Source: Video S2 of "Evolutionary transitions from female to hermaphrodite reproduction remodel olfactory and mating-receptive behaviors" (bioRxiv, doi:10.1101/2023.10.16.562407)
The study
The authors compare the mating behaviours of male/female Caenorhabditis species with those of closely related male/hermaphrodite species. They film animals with partners on bacterial lawns and test how species, age, mating history and selected genes affect behaviour.

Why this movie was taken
It is part of the basic description of how females of a male/female species behave with a male. It shows one mating pair of wild-type virgin C. nigoni, a female and a male. Assay animals were normally 1-day-old adults, well fed, on a lawn of E. coli OP50 on agar. There is one panel, in transmitted light, with no fluorescent marker; the frames appear grey. It was recorded through a 20X/0.5 Ph2 air objective with a phone camera on the microscope. Playback is real time (1x). No clock or scale bar is visible in the two frames checked; the female is about 1 mm long. The exact frame interval is not stated, and many frames in the file are duplicates.

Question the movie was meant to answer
Do the female's movement, posture or vulval region change while she is with the male, and if so, when relative to contact by his tail?

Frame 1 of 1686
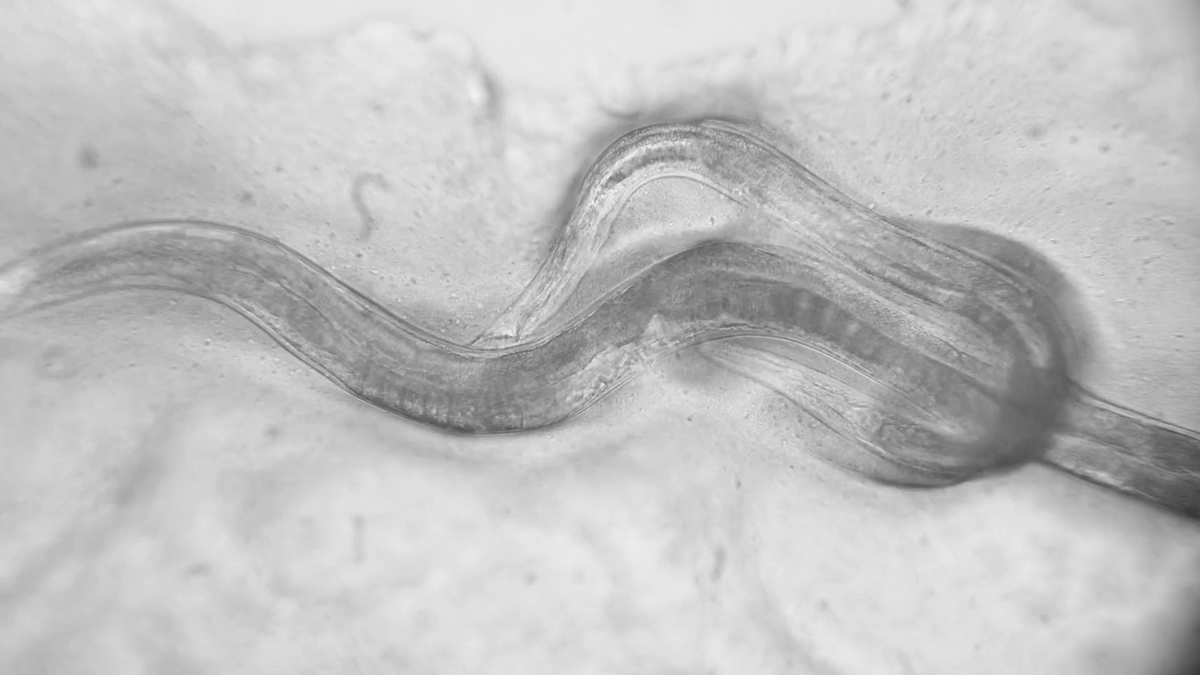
Two nervous systems have to coordinate here: a virgin *C. nigoni* female and a male trying to copulate with her. From work mainly in *C. elegans*, the male presses his tail against his partner and backs along her, turns if he reaches her end, stops at the vulva, inserts his spicules and transfers sperm into the uterus (PMC1564418). The female's body-wall muscles set her speed and posture, while vulval muscles can open the slit in her ventral midbody. *C. nigoni* females make no sperm of their own, so they need a male to reproduce. The movie asks whether the female actively helps, by slowing, changing posture or altering her vulva, and whether this follows contact by his tail.

The pair is already in close contact. The thicker female, filled by dark intestine, lies in a shallow sinusoidal bend, while the slimmer male coils around her between a small ventral notch, probably the vulva, and one end of her body. The male end on her concave side, nearest the notch, holds a rounded structure like a pharyngeal terminal bulb and tapers beyond it, so it is probably his head. His tail would then be the end lying along her opposite flank, not at the vulva. One frame cannot show whether she is moving, so her posture and this notch serve as the baseline.

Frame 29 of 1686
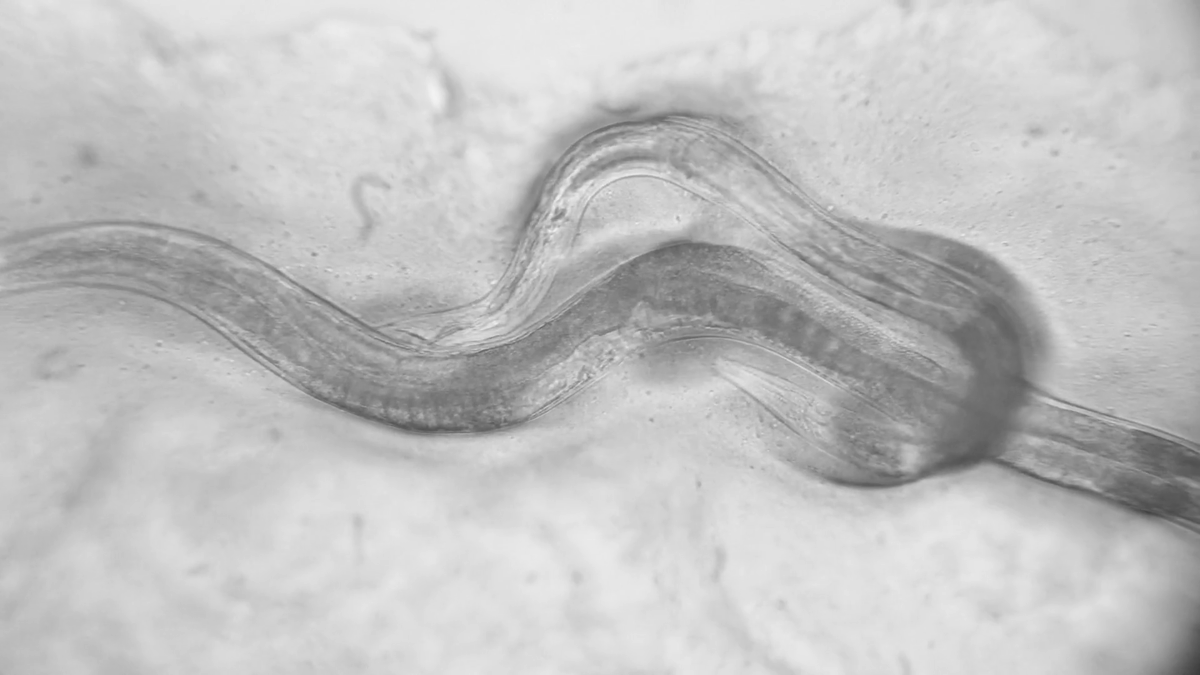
The male is scanning backward along the female, while she creeps slowly headfirst rather than stopping. The agar itself is moved by about half a body width late in the interval, so motion has to be read against its debris. Measured that way, her probable vulva and banded gut advance by roughly a third of a body width or less, while her bends stay in place.

The male's coil follows his own length. The end on her outer flank advances by about half of her body width against the lawn, and by nearly a full width along her surface, while the end beside the notch withdraws toward the coil. That withdrawing arm contains a rounded structure, probably the terminal bulb of the pharynx, which makes it his head. The advancing end is then his tail, backing along her surface as *C. elegans* males do when searching for a vulva, here on the flank opposite the vulva.

Her notch looks less distinct, but focus has changed there, so vulval opening cannot be inferred.

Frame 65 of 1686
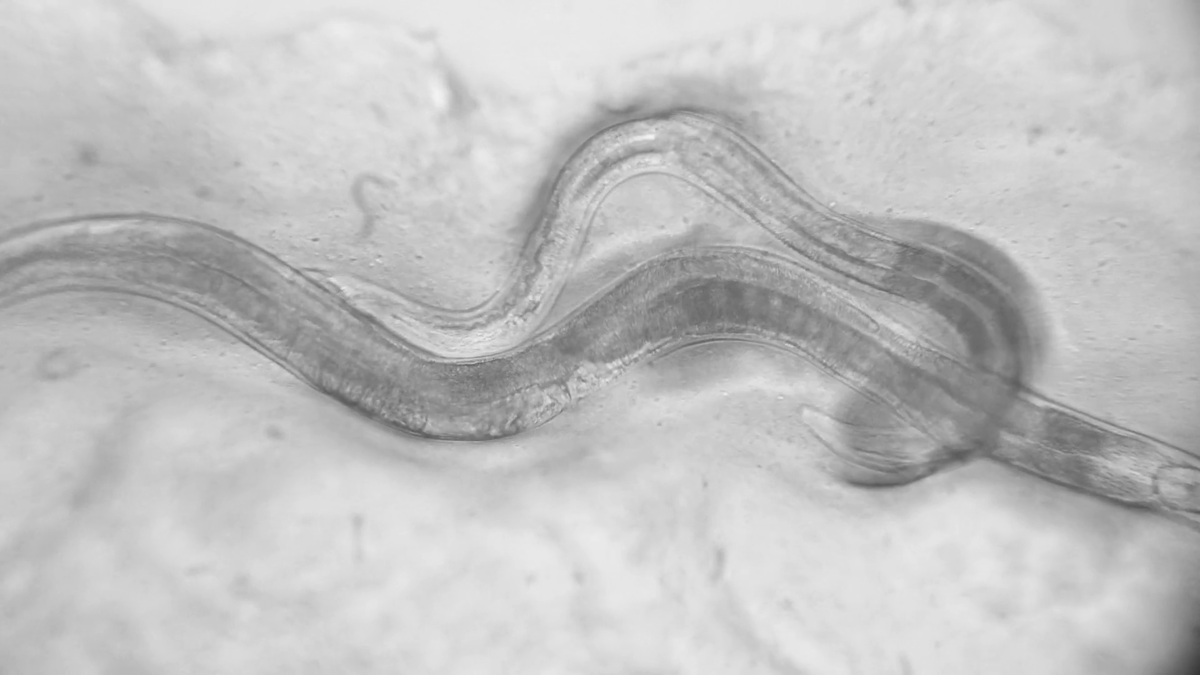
The female is backing up, and the male backs along with her. A rounded terminal bulb of her pharynx has come into view beyond the front of her dark intestine, which puts her head on the far side of his coil. Her gut contents and ventral notch then shift tail-first by roughly one body width, slowly at first and faster later. Her bends hold their place, so her body is following its own track, as in sinusoidal crawling, and she has not become immobile.

The male's head withdraws toward the coil as his tail advances along her flank, as expected if he is running backward. However, his tail travels about as far as her notch does, so here he is mostly keeping pace with the same stretch of her surface. Sensory rays probably help maintain that contact. His tail is on the flank opposite the notch, and no vulval opening can be discerned.

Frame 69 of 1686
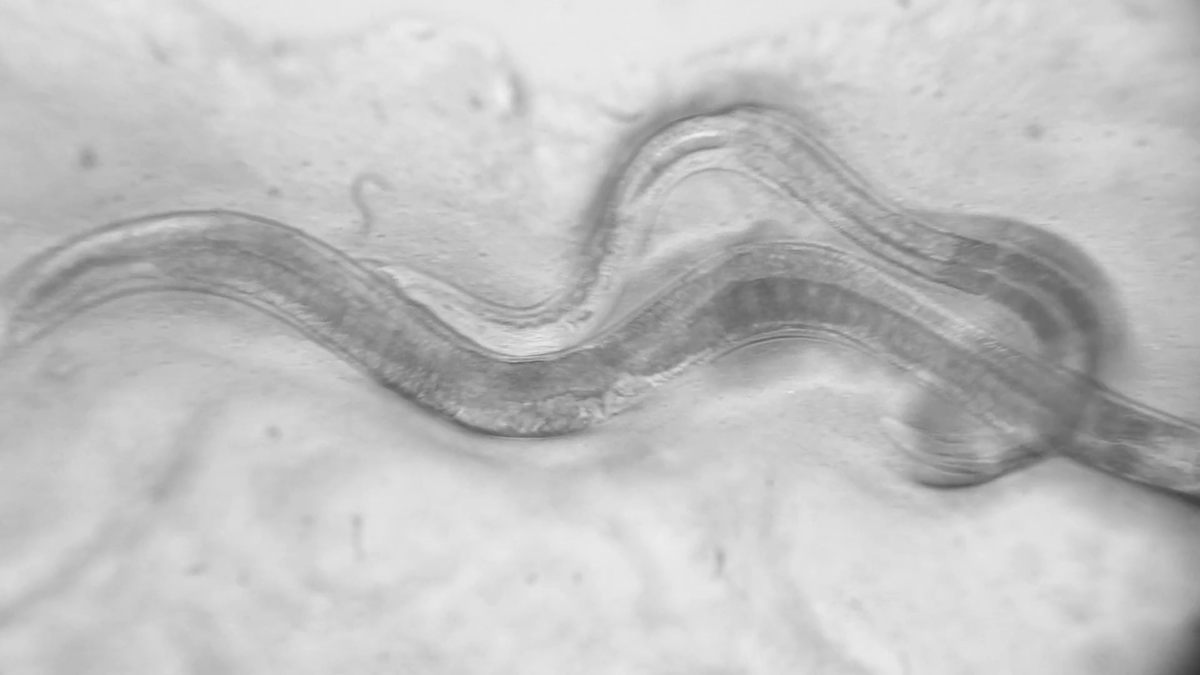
The female keeps backing while the agar is moved beneath the pair, and the male backs with her. Both worms shift headward with the lawn debris, so most of that displacement is recentring, not the female crawling forward. A few specks stay fixed because they lie in the optics, so only debris on the agar can serve as the reference.

Measured against the debris and her own bends, which stay put on it, the female's dark gut and ventral notch slip tailward by about a quarter of a body width in this short interval. Her body-wall muscles are therefore still passing a backward wave along a fixed track. The front of the male's intestine also moves tailward within his coil, and the pale, pointed end beneath her draws toward the coil, so he is still running backward around his own bend.

The end curled beneath her shows fine parallel streaks, but it is continuous with the arm that carries his pharyngeal bulb, so these are not tail rays. Vulval opening cannot be judged, and his tail is not at the vulva.

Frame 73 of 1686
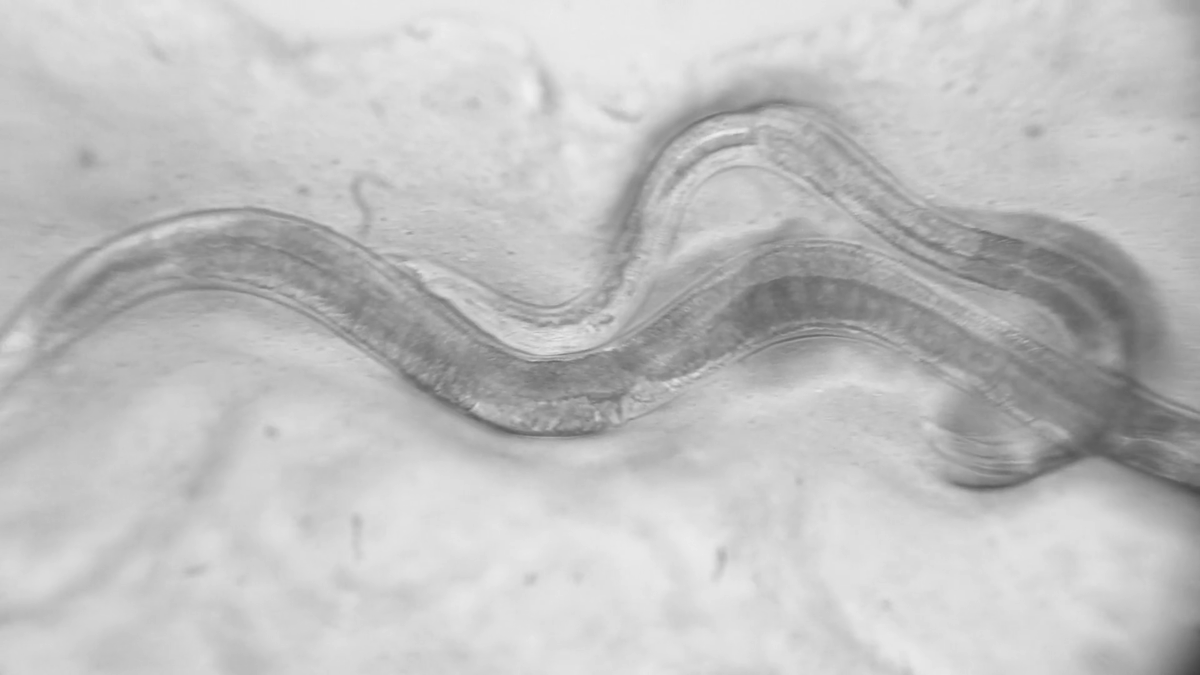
The female is still backing steadily under the male's curl; she has not paused. Most of the pair's headward displacement is shared with the lawn debris, so the agar is still being repositioned. Against that drift her bends hold their place while her gut and probable vulva slip tailward by somewhat more than a tenth of a body width in these few frames.

The male keeps his tight curl around her anterior body, but it is a bend he is travelling through. The front of his gut moves tailward along his outer arm, and the streaked end beneath her draws headward toward the coil. That end is his head, so he is backing, with his tail held along her opposite flank. Because she backs at the same time, his tail gains little ground along her surface.

Her probable vulva is sharper at midbody as a thin slit reaching the cuticle, probably because focus has changed, and nothing touches it.

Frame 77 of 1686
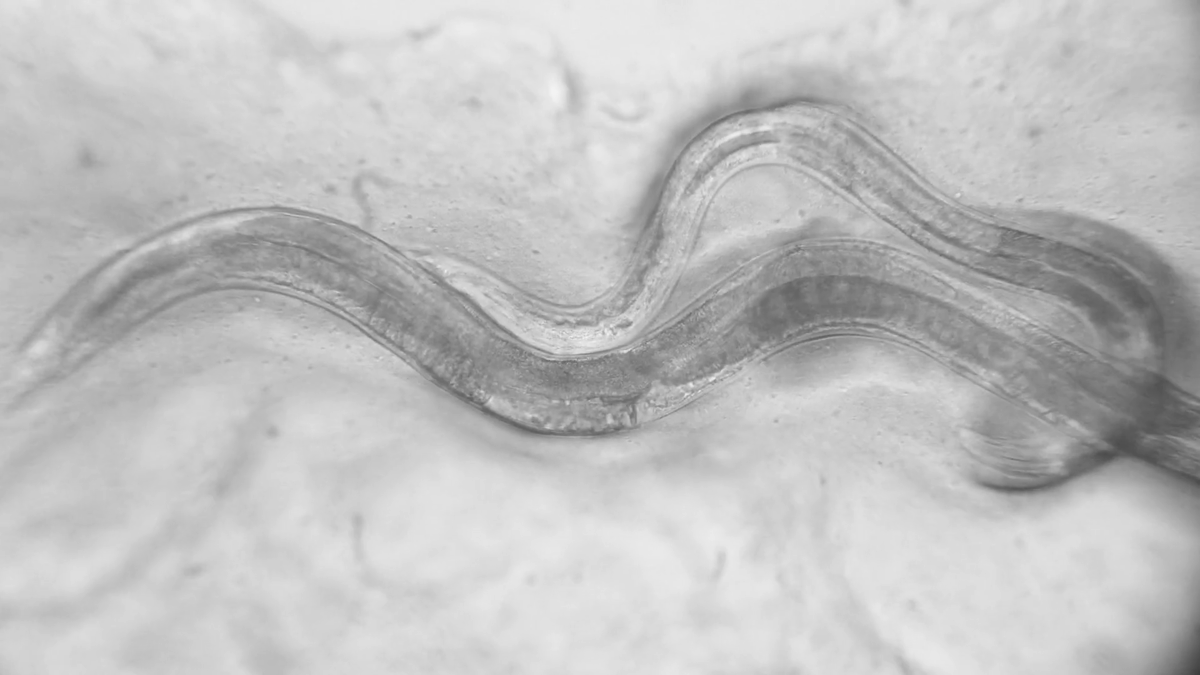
The female is still backing slowly rather than immobile, while the male keeps his curl around her anterior body. Most of the pair's headward shift matches the lawn debris, so the agar is still being moved. Against that drift, her bends stay in place while her gut and probable vulva lag toward her tail by somewhat more than a tenth of a body width, which repeats the earlier pattern.

The male's gut lags the same way along his outer arm, and his streaked head end moves more headward than the drift, drawing a little toward his coil. Together these show that he is backing around his own curl, as a male does when scanning, while she backs beneath him. His tail stays on the flank opposite her midbody slit. The slit is a thin line reaching the cuticle with no sign of opening, so there is still no vulval response that could be linked to contact by his tail.

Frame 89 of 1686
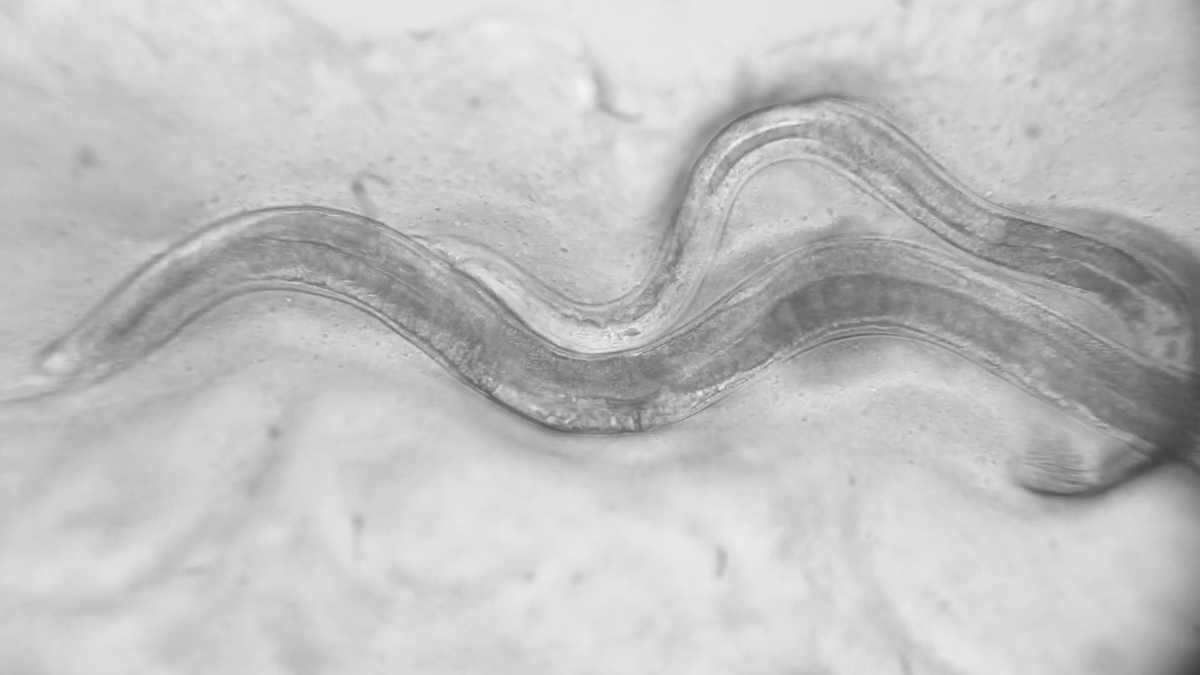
The female's backing slows: while the lawn texture is nearly fixed, her probable vulva moves tailward by only about a tenth of a body width. Her bends stay in place, so her body-wall muscles are probably still passing a weak backward wave along her. The agar then shifts again near the end and carries the pair with it.

The male keeps backing. The front of his gut moves tailward along his outer arm, his tail slides tailward along her flank, and his streaked head end draws steadily back into the coil. He is therefore withdrawing his head from her ventral side while his tail searches along the opposite side, the tail-first scanning known from *C. elegans* (PMC2715377).

Her slit is a thin line spanning the tissue between gut and cuticle and shows no opening, and she has not become immobile. Neither response could yet be tied to contact of his tail with her vulva.

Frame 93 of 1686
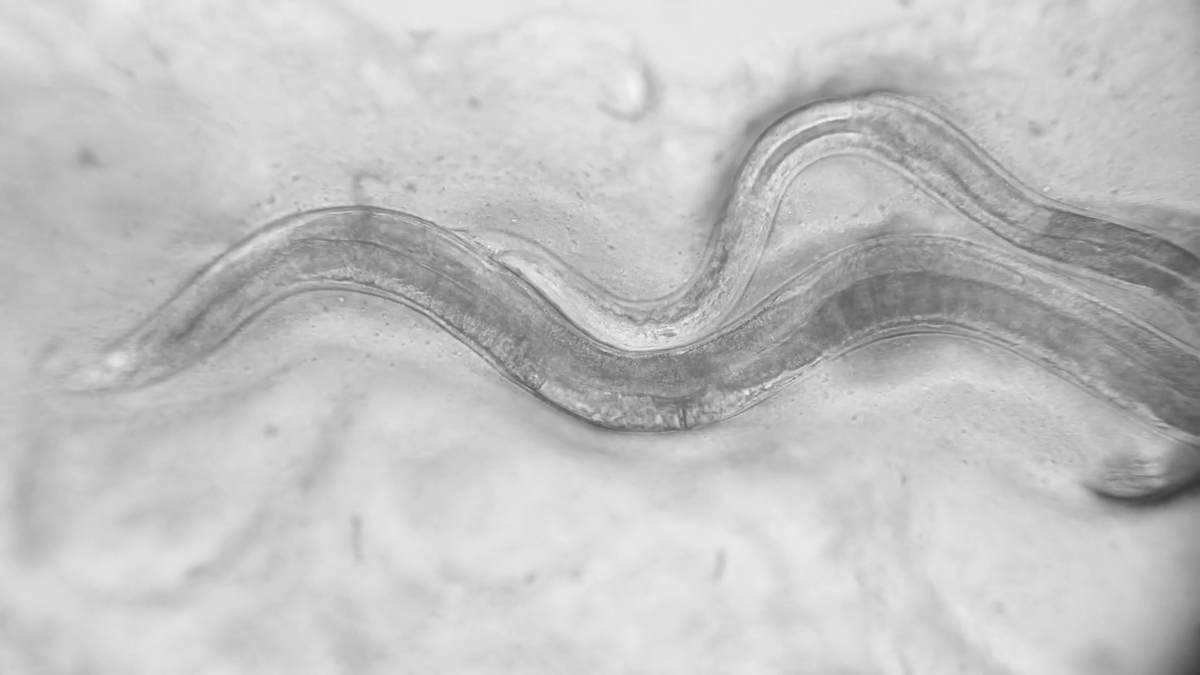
The female keeps backing slowly, and the male keeps backing around his coil at her anterior body; neither animal starts a new action in this brief interval. Nearly all of the pair's headward displacement is shared with debris on the agar beside the male, so it again reflects movement of the agar rather than her own crawling. Relative to that debris, her bends stay about in place while her probable vulva lags tailward by roughly a tenth to a fifth of a body width, as expected if her body-wall muscles are still passing a weak backward wave.

The male's gut lags the same way, and his streaked head end moves a little further headward than the agar. He is therefore still backing, with his head being drawn out from beneath her and his tail trailing along her opposite flank. Her slit stays narrow and untouched, so her vulva shows no visible response, and his tail has not reached it to provoke one.

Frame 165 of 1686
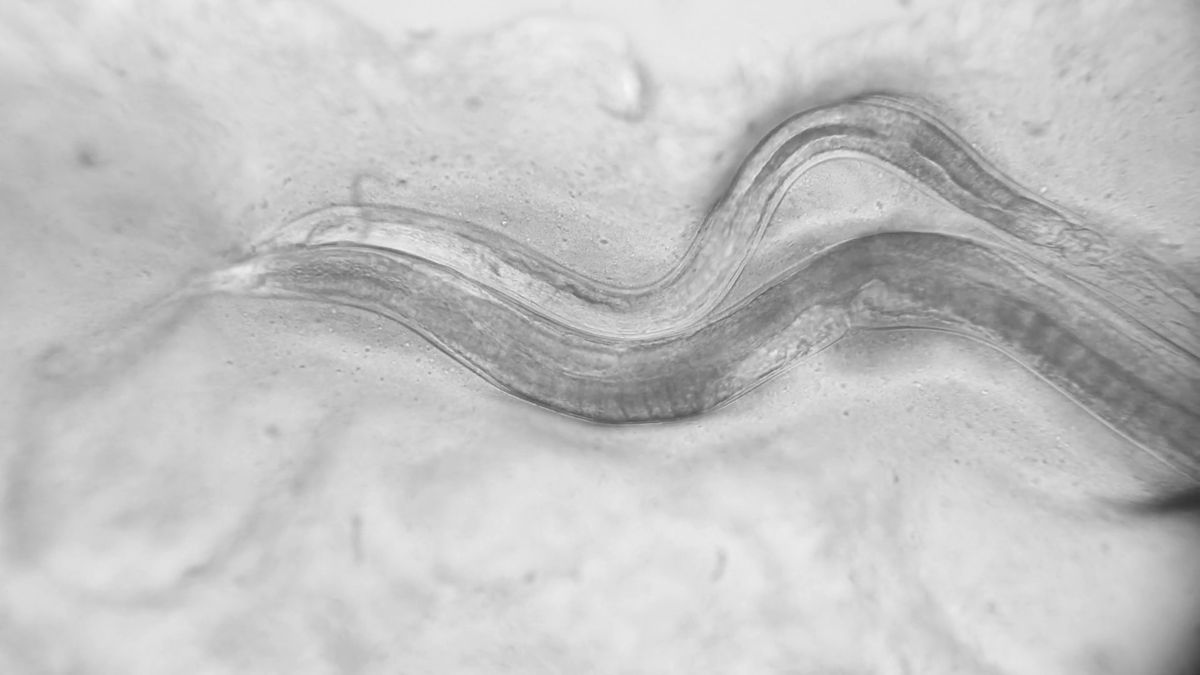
The female is now crawling forward, so the slow backing has given way to active headfirst movement. She first pauses, then her tapered tail end, vulva and banded gut all advance, faster with time, by about one and a half body widths; the agar shifts by only a fraction of this. Her bends keep their places, so her body-wall muscles are driving a forward wave that carries each segment along the same track.

The male backs in the opposite direction. His slender tail, with dark spicule-like streaks inside, slides about two body widths tailward against the lawn along the flank opposite her vulva, and farther still along her moving surface. His gut follows around his bend until his terminal bulb and pale pharynx appear behind it, while his head is pulled out from beneath her anterior body. This is tail-first scanning, on the side away from the vulva.

A pale wedge lies beside her gut next to the vulva, but the cuticle outline there stays continuous, so opening cannot be inferred. She is not immobile, and his tail has not touched her vulva.

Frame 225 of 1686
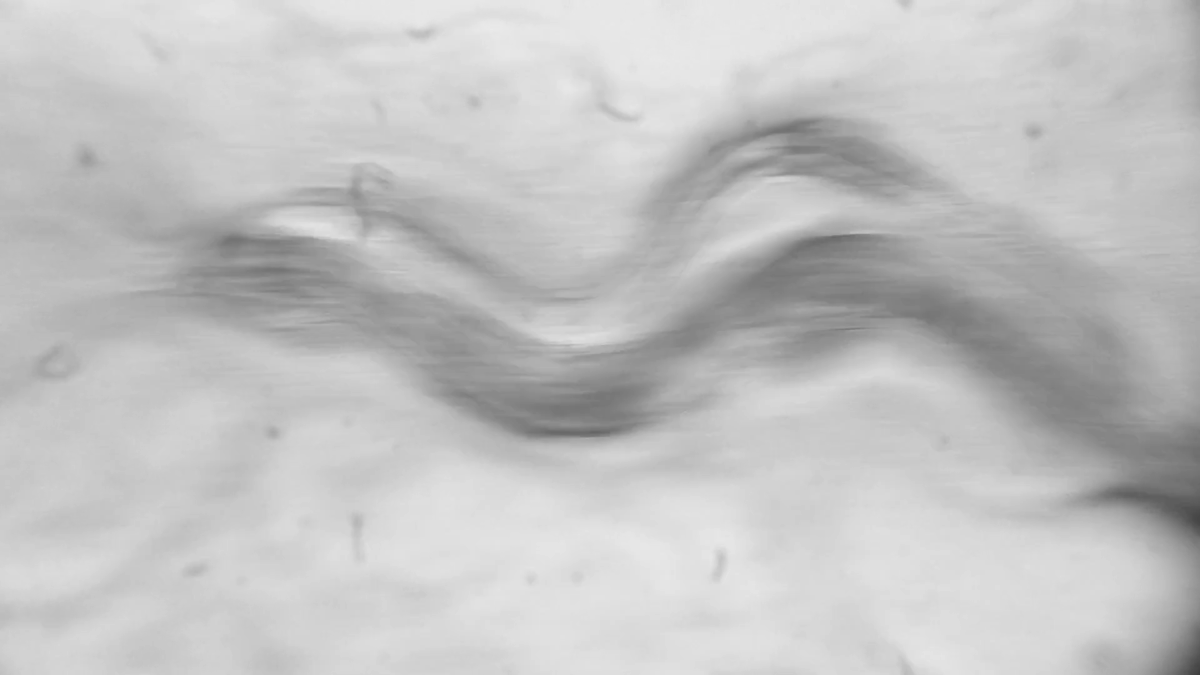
The male reaches the end of the female and turns around her posterior body, and she reverses as he does so. His tail first runs down the flank opposite her vulva to the start of her tapering tail. It then curls sharply across her, seen as a pale band over her body, and emerges on her ventral side. In *C. elegans* a male that reaches his partner's end without finding the vulva makes this sharp ventral tail curl and searches the other side (PMC2715377), which is what his backing now allows.

Against the lawn debris, the female first finishes her forward crawl, moving headward by about half a body width, then stops briefly. As his tail curls over her she backs by a similar distance while her bends hold their places. Her motor circuit has probably switched from a forward to a backward command, perhaps because of his touch, though one coincidence cannot show that.

A narrow, closed slit is visible between rounded masses of pale tissue, probably vulva and uterus, and his tail is far from it. Motion blur in the last frame prevents further judgement.

